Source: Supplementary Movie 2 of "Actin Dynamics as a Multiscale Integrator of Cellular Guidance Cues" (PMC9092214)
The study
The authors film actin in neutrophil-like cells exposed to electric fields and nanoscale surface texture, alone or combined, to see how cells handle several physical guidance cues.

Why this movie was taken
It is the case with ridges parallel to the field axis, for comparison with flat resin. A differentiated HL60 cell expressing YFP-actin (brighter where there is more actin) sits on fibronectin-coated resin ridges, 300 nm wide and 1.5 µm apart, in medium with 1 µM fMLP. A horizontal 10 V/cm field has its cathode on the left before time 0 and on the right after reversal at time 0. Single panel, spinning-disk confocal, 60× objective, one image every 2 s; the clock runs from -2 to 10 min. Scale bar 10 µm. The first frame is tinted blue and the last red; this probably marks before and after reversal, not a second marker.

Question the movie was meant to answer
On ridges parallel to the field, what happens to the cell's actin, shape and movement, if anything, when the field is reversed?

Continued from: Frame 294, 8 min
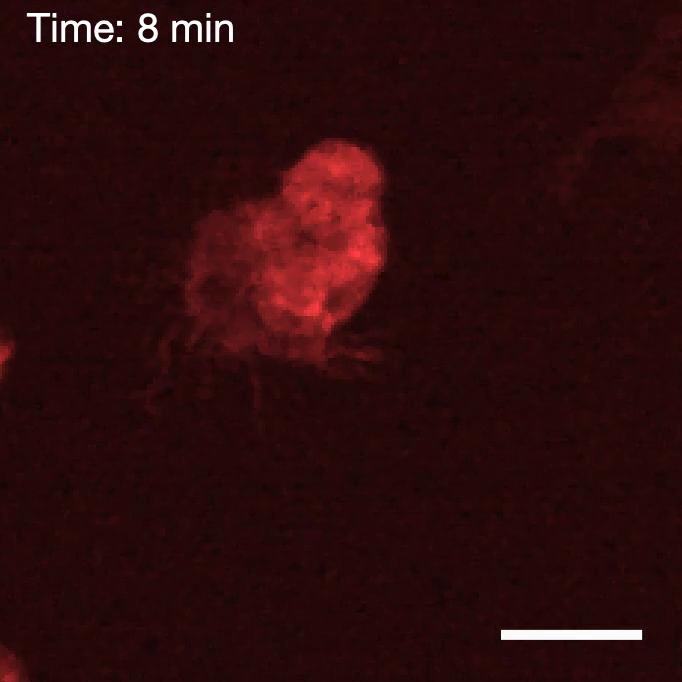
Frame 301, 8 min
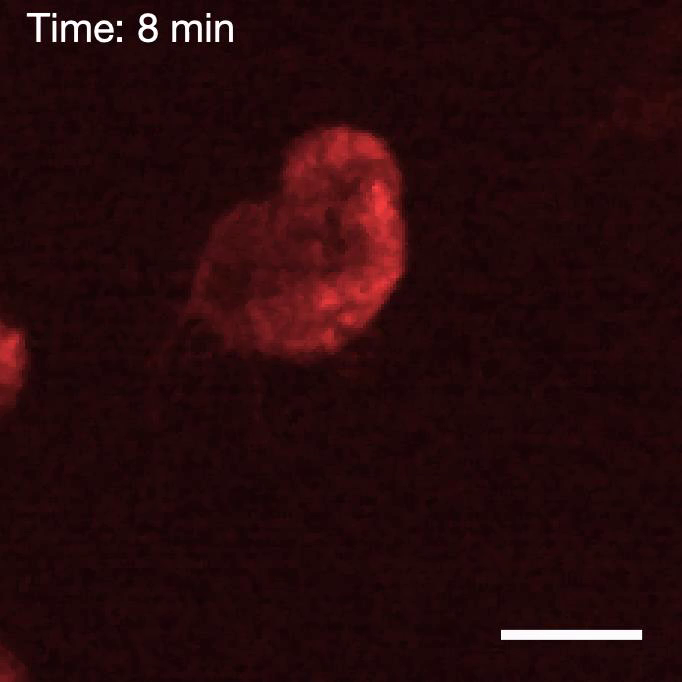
The cell joins its two front lobes into one continuous leading edge facing the cathode. The notch between them fills as a dense actin band forms along the cathodal margin, and the patchy sheet behind it clears into a broad actin-poor interior. The upper lobe hollows out in the same way. This again fits an Arp2/3-driven wave moving outward to the membrane while older network disassembles, and it now organizes most of the front at once. The edge advances about 1.5 µm cathodally and 1 µm across the field axis in about 14 s.

The lower front bulges toward the base's cathodal process, which fades almost entirely. That supports a temporary anchor, probably released or overrun. Late on, the upper anodal flank draws in by about 1 µm and smooths, perhaps under myosin II tension, while its lower corner stays tethered by a faint strand. The rear is therefore only starting to release. General dimming and possible focus drift mean the fading strands need not all have detached.

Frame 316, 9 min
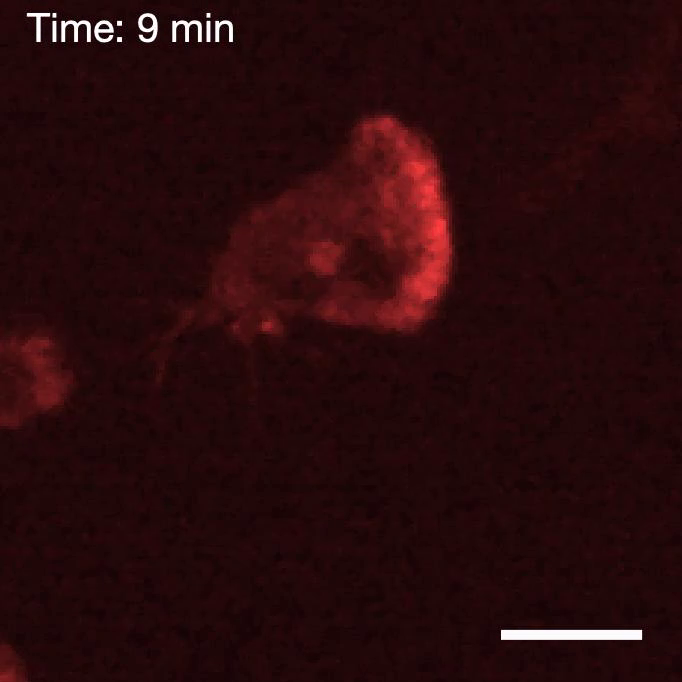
The cell now crawls toward the new cathode with a clear front and rear. The dense YFP-actin band moves to the cathodal margin and thins into a smooth arc about 15 µm wide, set almost square to the field. That edge advances about 3 µm, probably driven by Arp2/3-based assembly, while the network behind it clears. Reorientation is thus completed by a flank-born front, not by the early U-turn alone.

The sides and rear follow. The anodal notch straightens into a taut flank, the lower front pulls free of the base and withdraws by nearly 2 µm, and the rear body moves up by about 1.5 µm. Myosin II contraction probably contributes. Strands I thought were fading reappear behind the retreating body, as expected of still-attached retraction fibres.

A small interior actin focus grows late without moving any edge, perhaps a new wave igniting. A neighbouring cell also advances about 3 µm cathodally, which supports field guidance, although one short advance could be chance.

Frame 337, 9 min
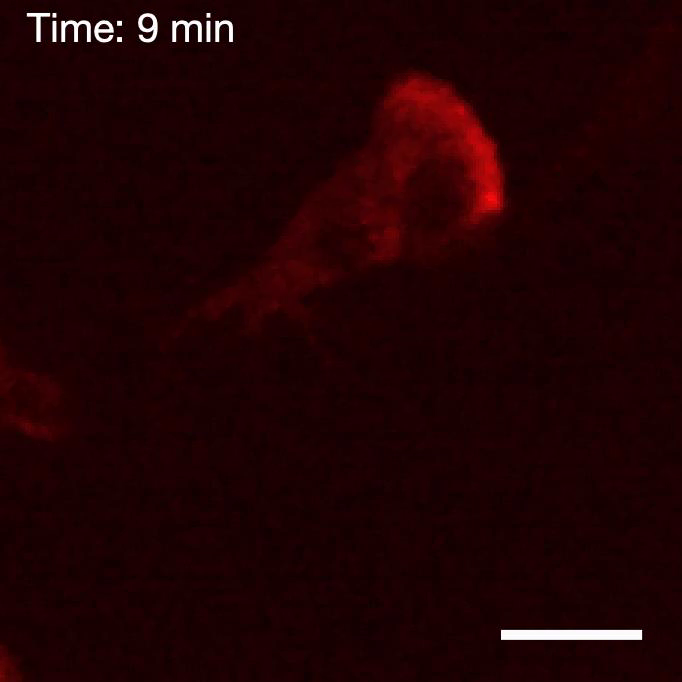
The cell keeps crawling toward the new cathode but veers across the field again, so the square alignment I took as completed reorientation was temporary. The leading edge gains about 3.5 µm cathodally and 3 µm across the field axis. Actin first builds into a dense cap at the arc's far end, away from the rear, which briefly overhangs toward the anode. The opposite end then loses its actin and folds into the flank, trimming the front to about 12 µm. The cap thins last, leaving the densest actin at the cathodal tip. Arp2/3-driven assembly is probably shifting along the edge, with the field biasing rather than fixing the heading.

The body narrows into an oblique taper while the rear base hardly moves, so the cell stretches, probably between protrusion and lingering adhesions. Several retraction fibres shorten or fade.

The interior focus dims early without spreading, so it was not the start of a productive wave. The neighbour stops advancing, weakening the support I drew from it.

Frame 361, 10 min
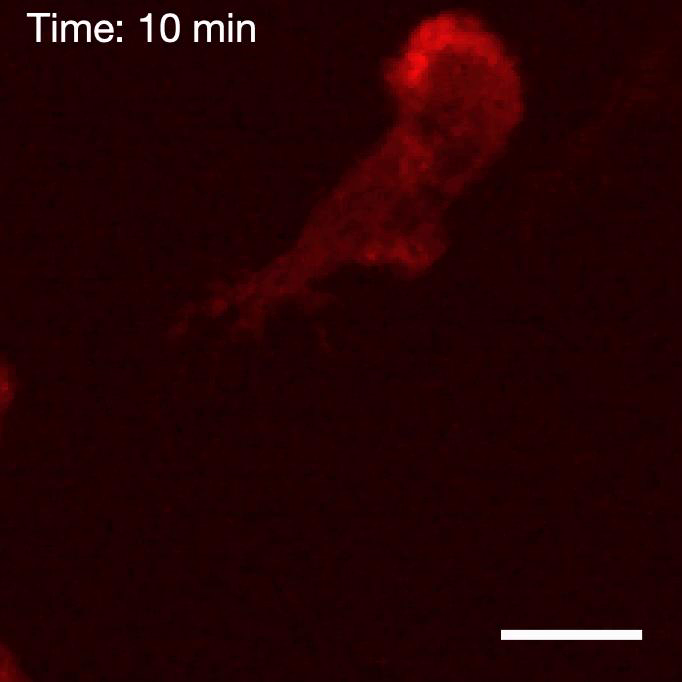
The cell's front turns away from the new cathode again, so even ten minutes after reversal the field biases its heading without fixing it. The dense cathodal rim first advances nearly 3 µm while a weaker actin patch forms on the anodal shoulder. Late on, the rim loses its actin and withdraws by about 1.5 µm, leaving the densest YFP-actin around the far cap and on that shoulder, which overhangs a narrowed neck. Arp2/3-driven assembly has probably shifted along the edge, as in earlier wave turns. Overall, the front pushes about 4 µm across the field axis.

On the cathode-facing flank, actin gathers near the earlier interior focus, and the edge then bulges outward by 2–3 µm. This may be another field-favoured side protrusion, like the one that built the last front, but the movie ends before it is tested.

The rear stays tethered by fibres, so the cell stretches further. The neighbour's edge withdraws almost 4 µm toward the anode, so it no longer supports field guidance.

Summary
This neutrophil-like cell moves by shifting excitable actin assembly, probably Rac- and Arp2/3-driven, along its edge while the body contracts and the adherent rear lets go. From -2 to 0 min, rings and patches of YFP-actin opened into a leading arc that advanced toward the old cathode, trailing a tail. After reversal the arc kept its direction for about 45 s and its edge kept advancing toward the new anode until about 100 s. Meanwhile its new-cathode end extended and its anodal end lost actin, so by about 2.5–3 min it had made a U-turn with the existing front while the old tail stayed a tail. From 3 to 5 min the cell crawled obliquely, then its front split and turned across the field. That front collapsed at 6–7 min. An actin burst on the cathode-facing flank built a new front at 7–9 min, which then veered across the field again. By 10 min the cell was stretched, with actin around its far cap and anodal shoulder and a new cathodal side bulge.

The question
The cell's response is clear, but probably not on ridges. Two companion movies show actin stripes about 1.3 µm apart, parallel to the field in one and perpendicular in the other; this cell shows none in either direction, so it is most likely the flat-resin case despite its file number. After reversal its movement along the field turns round, and its body shifts roughly 19 µm toward the new cathode between the 2 and 10 min frames. The actin front first persists, then rotates (2 min frame) and reaches an oblique cathodal heading (4 min frame). The shape changes from broad arc to hammerhead, taper, compact lobes (8 min) and stretched cell (10 min). The heading never stays aligned with the field.

The striped cells behave differently. With stripes parallel to the field, an arm grows along them toward the new cathode from about 3 min while the old front lingers. With perpendicular stripes, a new front ignites at the opposite edge within about 30 s and the old one is gone by about 2 min. In giant Dictyostelium cells, too, waves U-turn on flat surfaces but switch directly on ridges (PMC8942472). With one main cell per movie, this is only suggestive here.

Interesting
First, the fronts keep veering to the same side of the field. The body centre moved about 18 µm that way from 0 to 5.3 min, fell back about 8 µm during the collapse, then moved about 7 µm that way again; before reversal it had moved only 1–2 µm. A cell at the field's edge moved less than 1 µm, so stage drift is not the cause. Chance, or a lasting asymmetry in the cell, could explain it. Tracking many cells, with and without field, would test this.

Second, the cell uses two ways of redirecting: steering an existing front, then building one from its flank after collapse. I am fairly sure of the sequence, though focus shifted during the collapse, and less sure the field chose the flank. Imaging a Rac or PIP3 reporter over repeated reversals would show whether signalling precedes actin on the cathodal side.

Third, thin actin strands hold the rear while the front advances, and one process lengthened without matching body retreat. They may be retraction fibres, true protrusions or both; I am unsure. Imaging membrane and adhesion markers, and inhibiting myosin II, could separate these.

